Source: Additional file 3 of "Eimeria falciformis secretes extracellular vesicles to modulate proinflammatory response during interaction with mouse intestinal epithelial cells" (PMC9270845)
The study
The authors put freshly excysted sporozoites (the motile, invasive stage) of the mouse gut parasite E. falciformis onto cultured mouse intestinal epithelial cells (MIECs) inactivated with 4% paraformaldehyde for 20 min and washed. They collect the culture medium, separate it into vesicle and vesicle-free fractions, analyse the proteins, and test the vesicles on MIECs.

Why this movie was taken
It is the non-treated control after incubation: inactivated MIECs in Exo-clear medium, with no sporozoites added. The described culture was 18 h at 37 °C in 5% CO2; that the movie was taken at exactly 18 h is assumed. Companion movies show this control before incubation and the cells with parasites before and after. The image is a single grey panel with no fluorescent marker, apparently transmitted light; microscope and scale are not stated. The red clock runs from 00:00:00 to 00:00:24, probably h:min:s. The first and last frames show different fields, so the view may shift.

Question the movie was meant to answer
What do inactivated cells look like after incubation without parasites, and does anything in the culture move or change?

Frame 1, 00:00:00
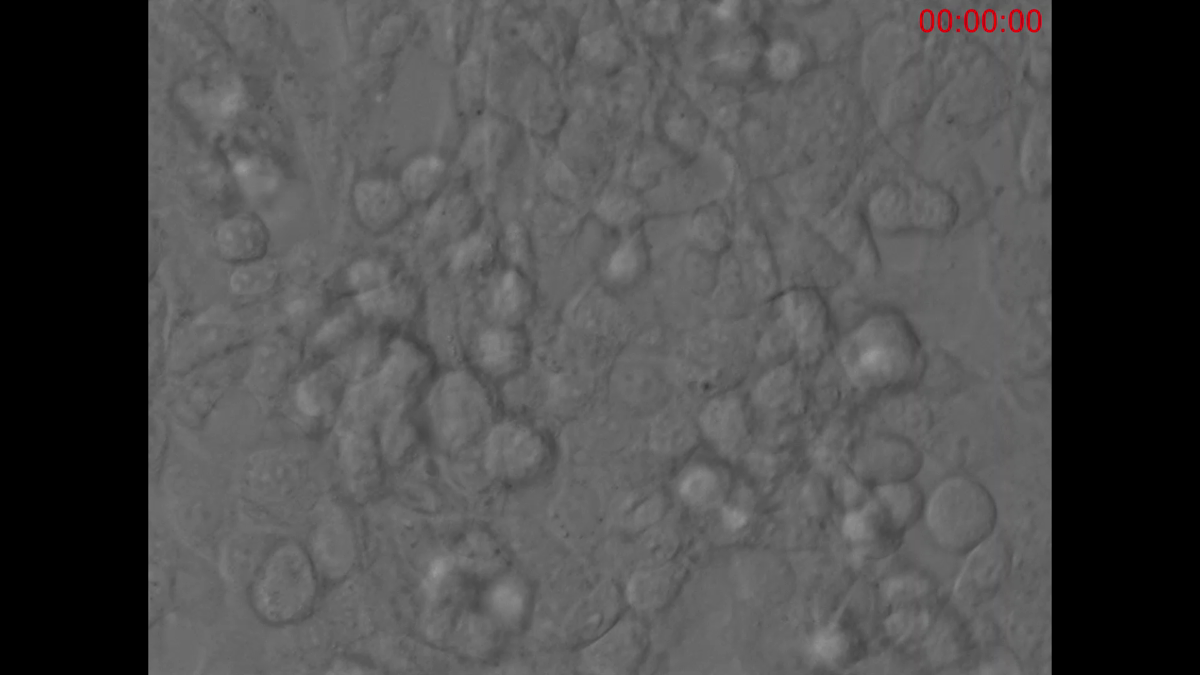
Mouse intestinal epithelial cells form a crowded, crosslinked layer here, with no parasites added. In life, such cells spread, adhere to neighbours, renew their membranes and release vesicles, and E. falciformis sporozoites glide onto them and invade, secreting proteins from apical organelles as they do so. Paraformaldehyde bridges amino groups on neighbouring proteins, locking cytoskeleton and surface proteins in place and stopping metabolism and regulated secretion. The fixed cells should therefore still offer sporozoites a host surface while contributing little of their own to the medium. This control tests that assumption: any movement, shedding or breakdown seen here cannot come from the parasite.

The layer looks intact after incubation, though one frame cannot say what it looked like before. Thin, flat cells with fine borders and granular interiors lie beneath rounded cells, some single and some piled into clumps, which stand out because their thickness and refractive index bend the light. The rounded cells were probably loosely attached, dividing or dying when fixed. A few smooth, nearly featureless spheres and ovals may be swollen cells or large membrane blebs, which paraformaldehyde induces in other cells [PMC10521345]. I see no clear slender sporozoites. One frame cannot show stillness either, and vesicles of exosome size would be too small to resolve.

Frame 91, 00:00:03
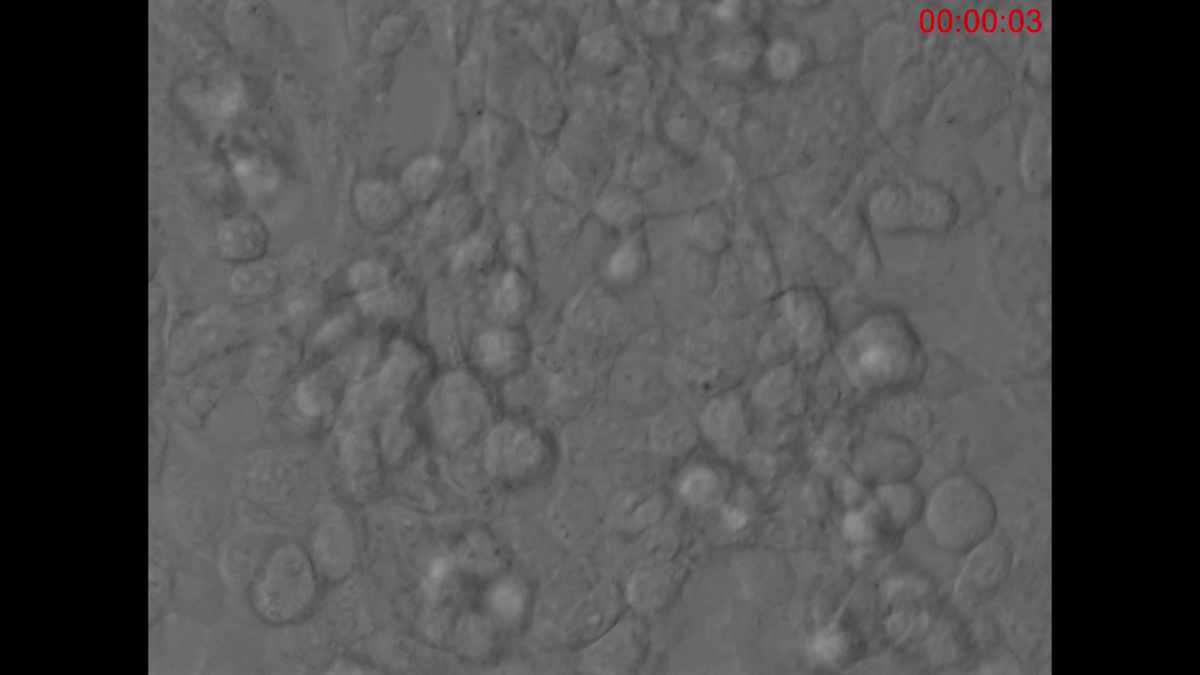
The fixed epithelial cells hold still over these three seconds, down to their larger contents, while a few minute particles among them jiggle. The rounded cells, clumps and smooth spheres keep their outlines and contacts. In the flat cells, the larger granules and a round body with small dark spots, probably a nucleus with nucleoli, stay in place.

The moving particles are roughly a tenth of a rounded cell across. One dark grain over the flat cells wobbles by about a twentieth of a rounded cell while a faint appendage swings beside it, another grain dims and darkens as if bobbing through focus, and a tiny knob on the margin of the pear-shaped cell is gone by about two seconds. Random movement with little net travel fits thermal jitter of debris or membrane fragments that are free in the medium or loosely tethered.

This makes the cells' stillness more telling. In living cells, motor proteins carry organelles at around a micrometre per second, and unbound granules jitter as these particles do. Larger granules that stay put therefore fit a cytoplasm crosslinked into a gel, with no ATP-driven transport. The smooth spheres neither grow nor retract, so if they are blebs they are probably finished products of fixation or earlier injury. Nothing glides across the layer, as expected without sporozoites.

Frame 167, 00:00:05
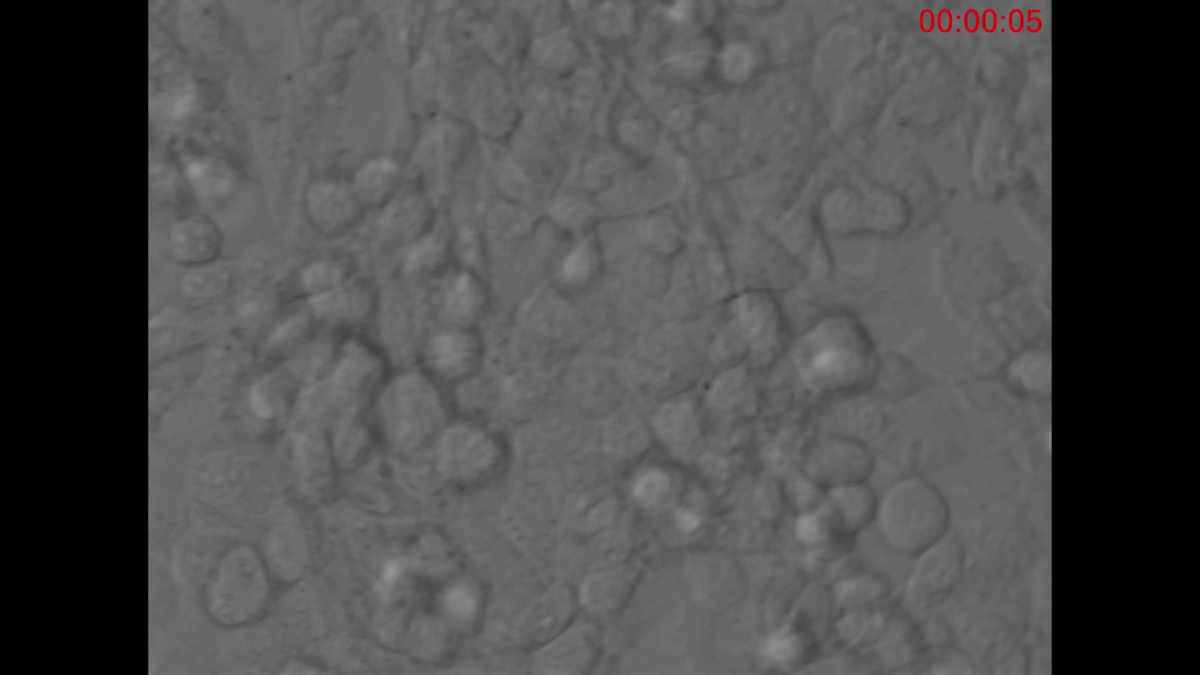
The fixed cells stay bound to one another and to the layer beneath them. Late in this interval the whole field slides sideways, bringing a new rounded cell into view, but flat cells, clumps and smooth spheres all shift by the same amount. That is the dish or view being moved, not migration: crawling cells would change shape and neighbours, and take minutes to cover such a distance.

The move works as a mild accidental tug on the culture. The rounded cells and spheres neither lag, roll nor detach, so they are probably anchored rather than floating, although a gentle shift that carried the medium along would be a weak test. Paraformaldehyde may have helped by crosslinking surface proteins to neighbouring cells and matrix, so cells that were loosely attached in life, as I suggested earlier, could now be held firmly. The fine granules look softer at the end, more likely from motion or focus than from dissolving contents.

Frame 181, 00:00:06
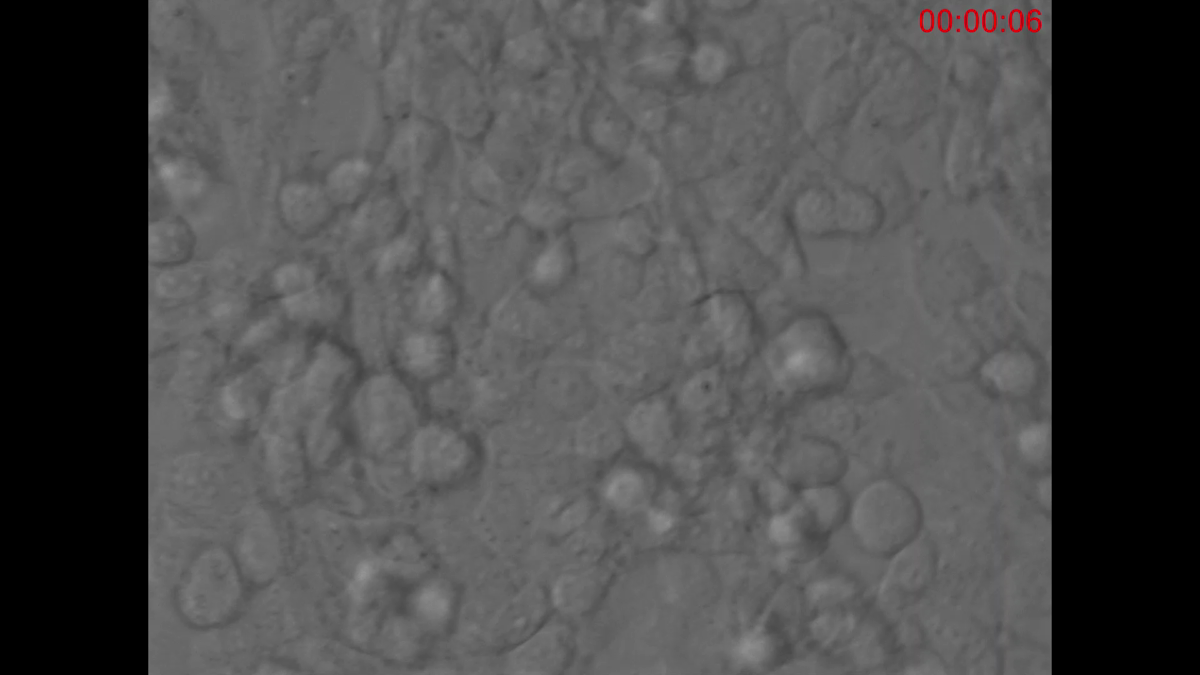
The crosslinked layer again moves as one piece, so the cells themselves do nothing visible. Flat borders, clumps and smooth spheres slide together by about the same distance, carrying more of a neighbouring rounded cell into view. The pear-shaped cell keeps its narrow connection to the fine strands above it, and the largest smooth sphere keeps its outline and contact with the cell below. That coherence strengthens the reading of anchored, fixed cells, probably held by crosslinked surface proteins and matrix, although such a short, gentle shift still cannot measure adhesion.

A few tiny dark specks do not travel with the layer: one now overlies a different part of a rounded cell. They hold their exact place in the image, so they are probably dirt in the optics rather than vesicles crawling or drifting over cells. They differ from the grains that jiggled beside the cells earlier, which moved at random while the view was still.

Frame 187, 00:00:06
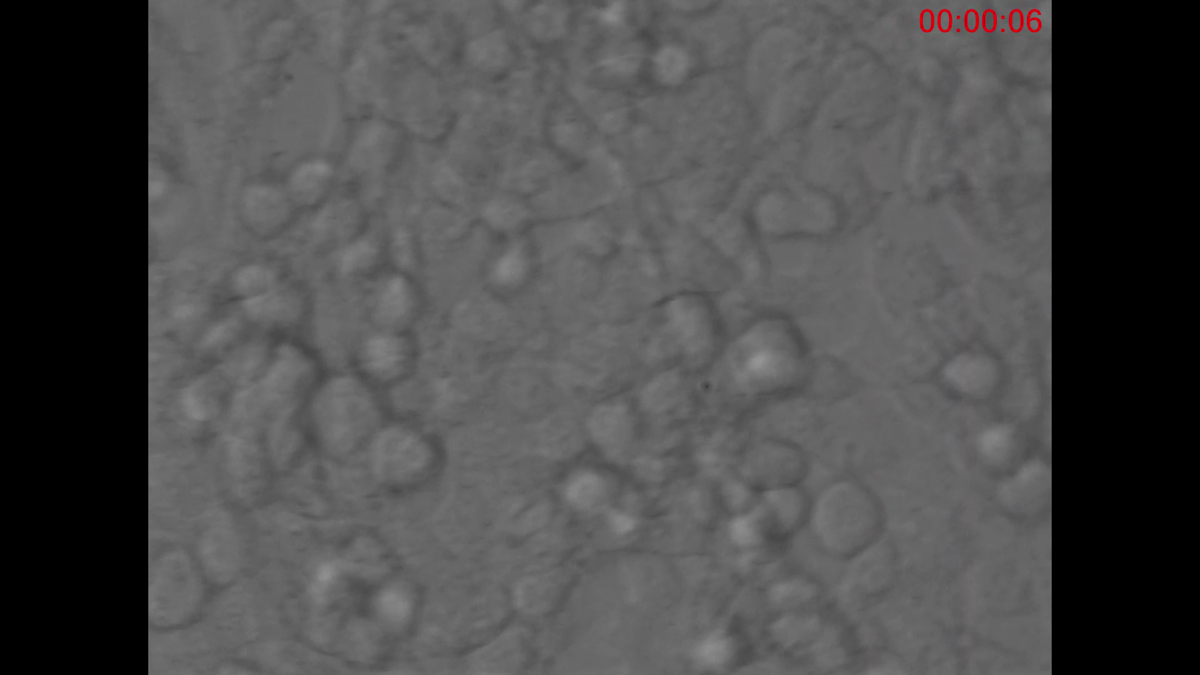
The fixed cells make no movement of their own: the whole layer is carried sideways again, faster toward the end of this fraction of a second. Tall rounded cells, piled clumps and smooth spheres keep pace with the flat cells, and the pear-shaped cell keeps its strand. This abrupt start tests anchorage slightly harder than before, but the medium closest to the layer may have moved with it.

A two-lobed cell with a shallow waist keeps its outline. It could be a cell fixed late in division, or two cells pressed together; crosslinking the actin and myosin of a cleavage furrow would halt it at whatever stage it had reached. The spots and lines inside its lobes fade, but granules fade across the layer at the same moment, so this is motion blur rather than fusion or lysis. The sharp dark speck that overlay a rounded cell now lies beside it, having stayed fixed in the image, which supports dirt in the optics.

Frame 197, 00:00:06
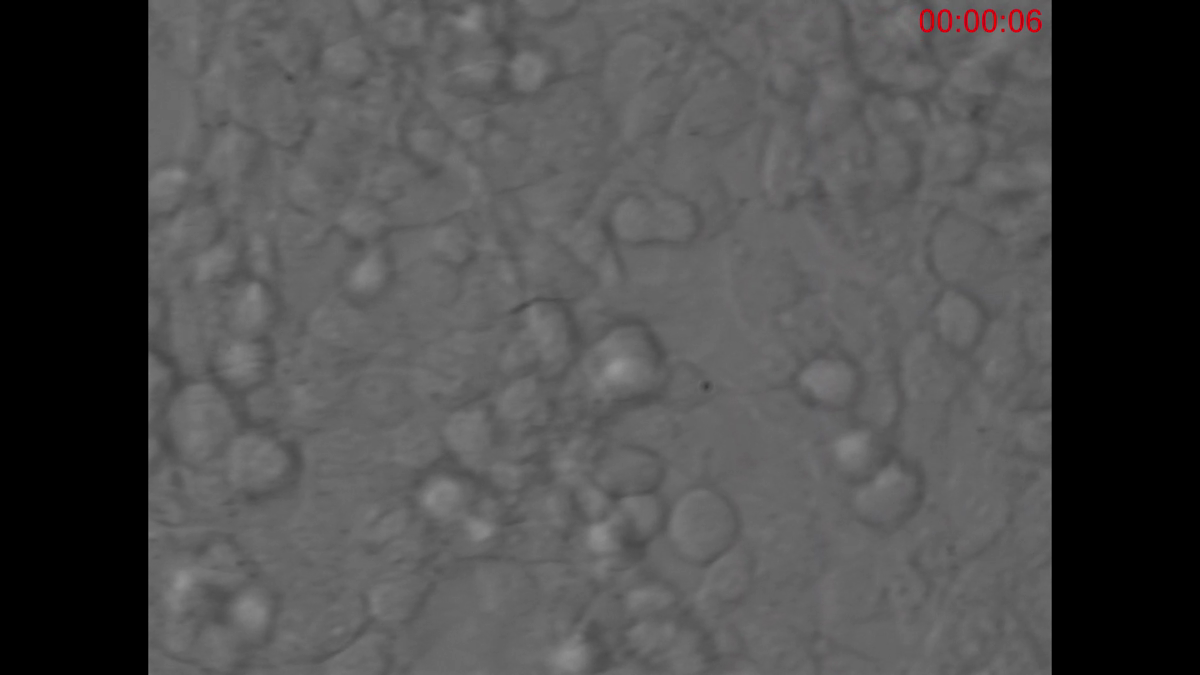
The fixed cells ride through the fastest slide so far, and then its slowing, without lagging, swaying or rolling. At its peak the layer travels most of the largest sphere's diameter in a fifteenth of a second, then drops to about a quarter of that speed, still moving. Such a burst tests anchorage better than a steady drift, since a loosely perched cell might overshoot or a tethered one rock. The pear-shaped cell keeps its strand and the largest smooth sphere its contacts, as expected if crosslinked surface proteins hold them. No cell-sized body streams past the layer either, so few cells seem to be floating free in this focal plane, though smaller vesicles could be there unseen.

As the motion slows, outlines return before contents: the two-lobed cell shows its round lobes and a flat cell beside the smooth sphere faintly shows an oval, probably a nucleus, but the fine granules are still smeared. Loss that follows the speed of the slide is motion blur, not lysis. Newly exposed cells beyond the smooth sphere, some rounded and some broad and pale, look similarly intact.

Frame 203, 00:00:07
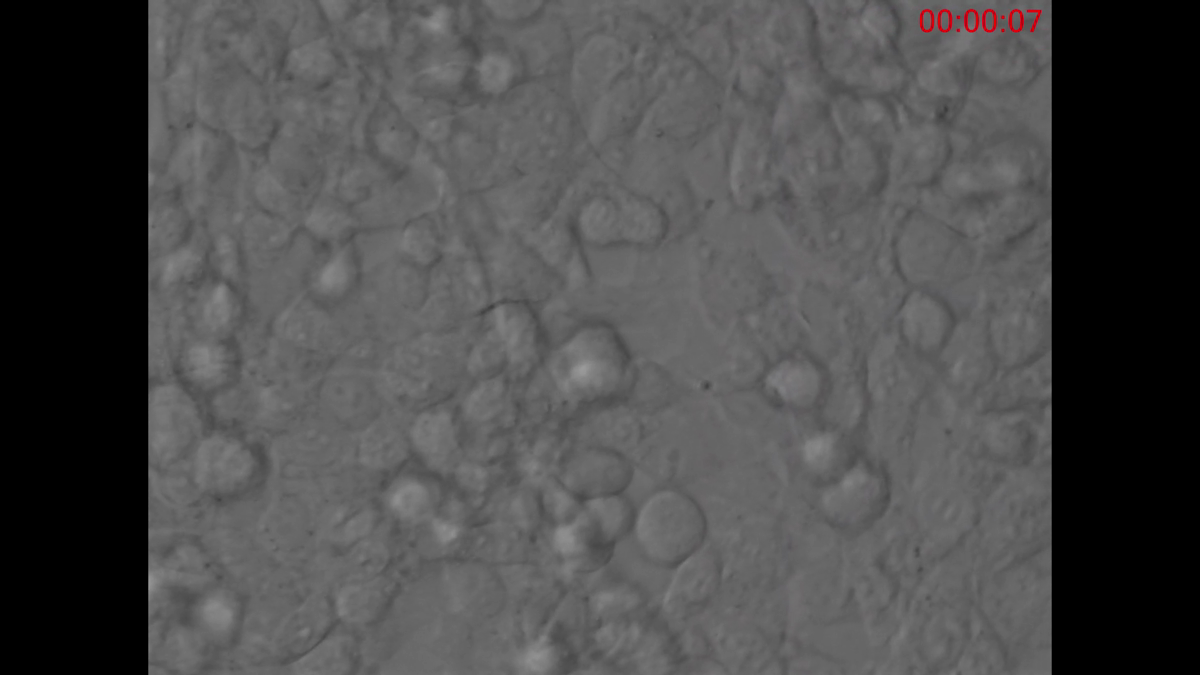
The fixed cells show no activity of their own. The layer is carried sideways, nearly halts, then takes one smaller step, and the clumps, flat cells and strand-tethered pear-shaped cell keep their spacing. This stop-and-go fits a stage moved by hand, and again nothing lags or rocks.

Their interiors are now sharp enough to compare, which confirms that the earlier fading was blur. Many flat cells show granules and pale ovals with a dark central spot, probably nuclei with nucleoli, so nuclear and cytoplasmic structure has outlasted incubation, as expected when crosslinked proteins resist breakdown. The largest smooth sphere stays featureless beside them, so its blankness is not blur. That favours a fluid-filled bleb, in which membrane has lifted from the cortex and organelles have largely been left behind, although a swollen, emptied cell could look similar.

The two-lobed cell regains two rounded outlines and fine internal texture, but no distinct line divides its lobes, so it remains weak evidence for division.

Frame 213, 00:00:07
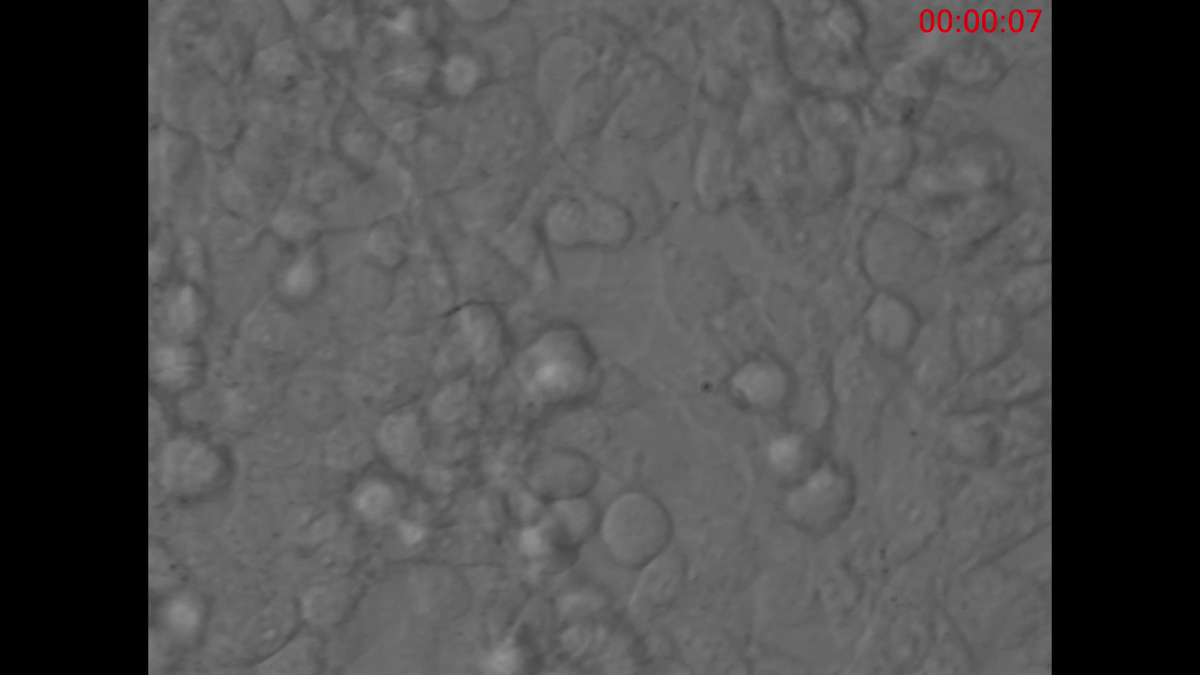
The fixed cells still do nothing of their own; the layer slides further the same way, with flat cells, clumps, smooth spheres and the two-lobed cell all shifting by nearly equal amounts.

The thinnest structures add a little evidence. A dark, kinked strand arching over a cell beside the central clump keeps its bend, and a small knob beside the largest smooth sphere keeps its place. A slack, flexible thread might flutter as medium moved past, so these look stiff or attached. They may be retraction fibres, membrane folds or protrusions stiffened by crosslinked actin, although the strand could simply be debris lying on the cells.

The specks now separate into two kinds. One, near the two-lobed cell, travels with the layer and is probably stuck to it, while the darker one stays put as the layer passes, again fitting dirt in the optics. Neither shows independent movement.

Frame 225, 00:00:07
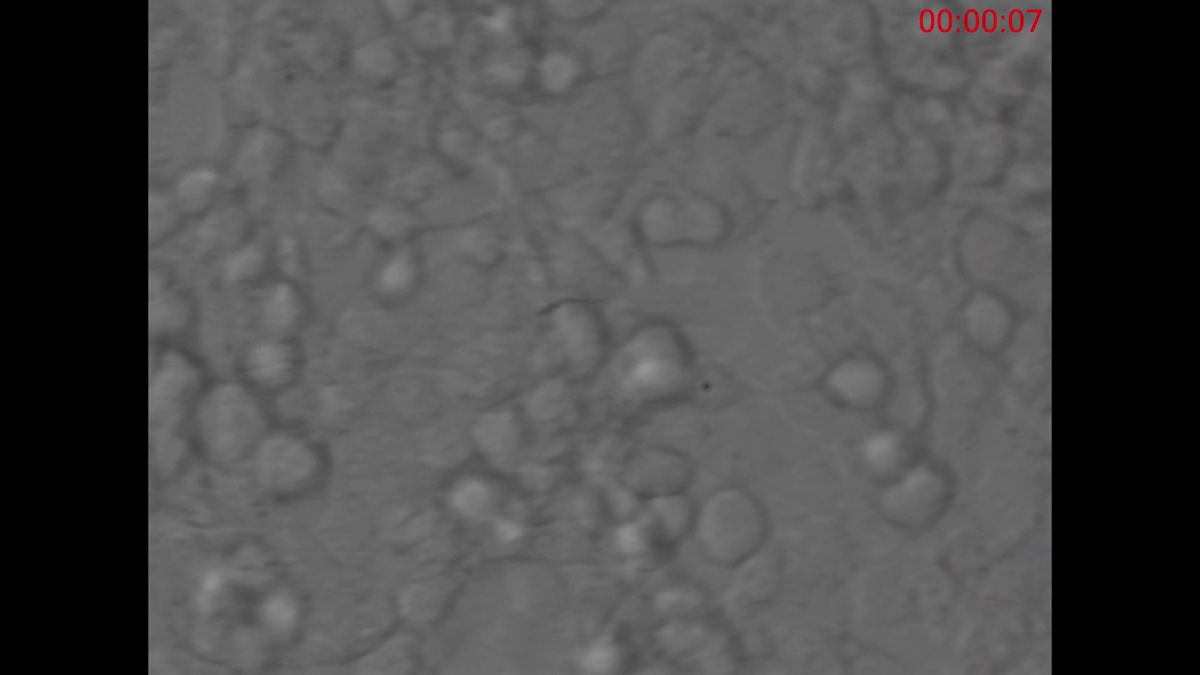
The fixed cells remain passive as the layer slides on a little, then reverses sharply and retraces about a third of the distance covered so far. A true reversal tests anchorage harder than starts and stops, since a tethered cell might swing past its resting place. Instead, the two-lobed cell, largest smooth sphere and pear-shaped cell all turn back with the flat cells, keeping their spacing, as probably expected of cells held by crosslinked surface proteins. The kinked strand also keeps its bend, but the knob beside the smooth sphere is no longer clear. Granules across the layer soften too, so blur, not loss of the knob, is the likelier cause.

The reversal brings back clumps of rounded cells that had slid out of view, including some grouped around a dark patch, and they return with the same arrangement. They probably piled up before fixation, by dividing, detaching or dying, because fixed cells cannot crawl together. Rounded cells are a patchy feature of this culture without parasites, so similar clumps in the parasite-treated culture would not by themselves show sporozoite damage.

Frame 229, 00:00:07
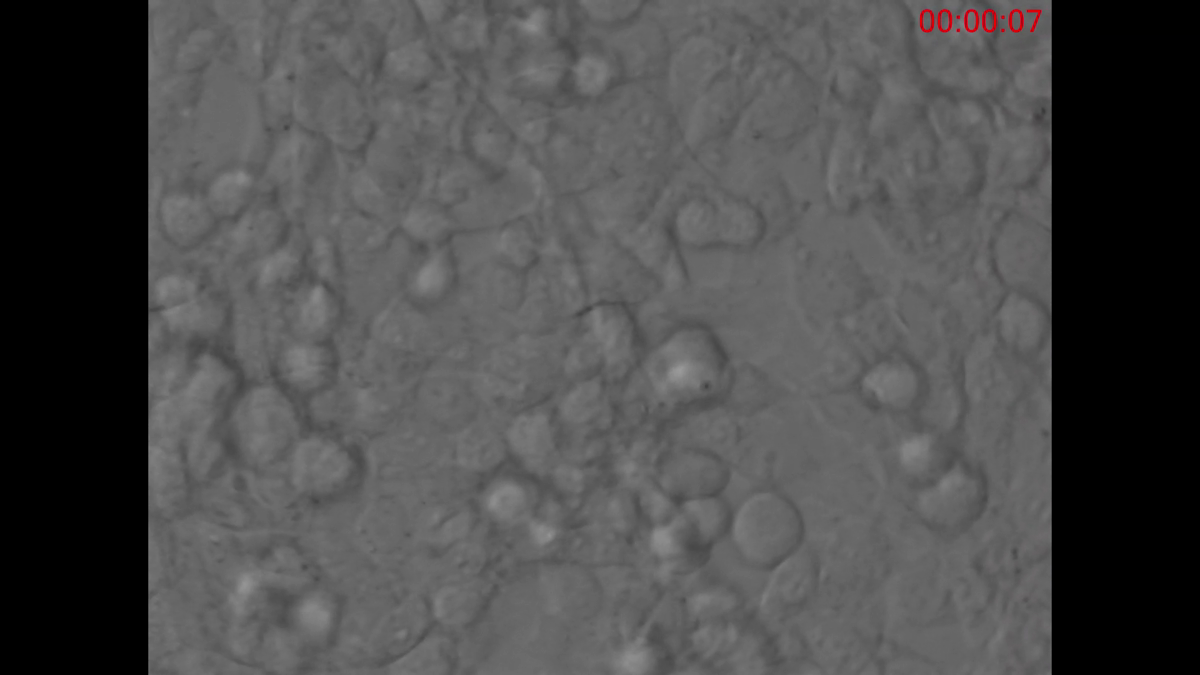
The fixed cells still show no activity of their own: the layer slides in two steps the same way and sharpens at the end, with clumps, flat cells, smooth spheres and the two-lobed cell shifting together. The small knob on the largest smooth sphere reappears as the view sharpens, which supports blur, not loss. Its persistence suggests a firm attachment, perhaps a crosslinked strand or membrane remnant.

Flat cells beside the clumps again show pale ovals with dark spots, probably nuclei with nucleoli, so the layer was neither lysing nor being stripped of contents during the slide. Small dark grains around the bases of rounded cells travel with those cells. They may be fragments shed before fixation, membrane folds or attached debris. If they are shed material, some particles in the medium could come from the host cells, but nothing here is seen leaving a cell, and exosome-sized vesicles remain invisible.

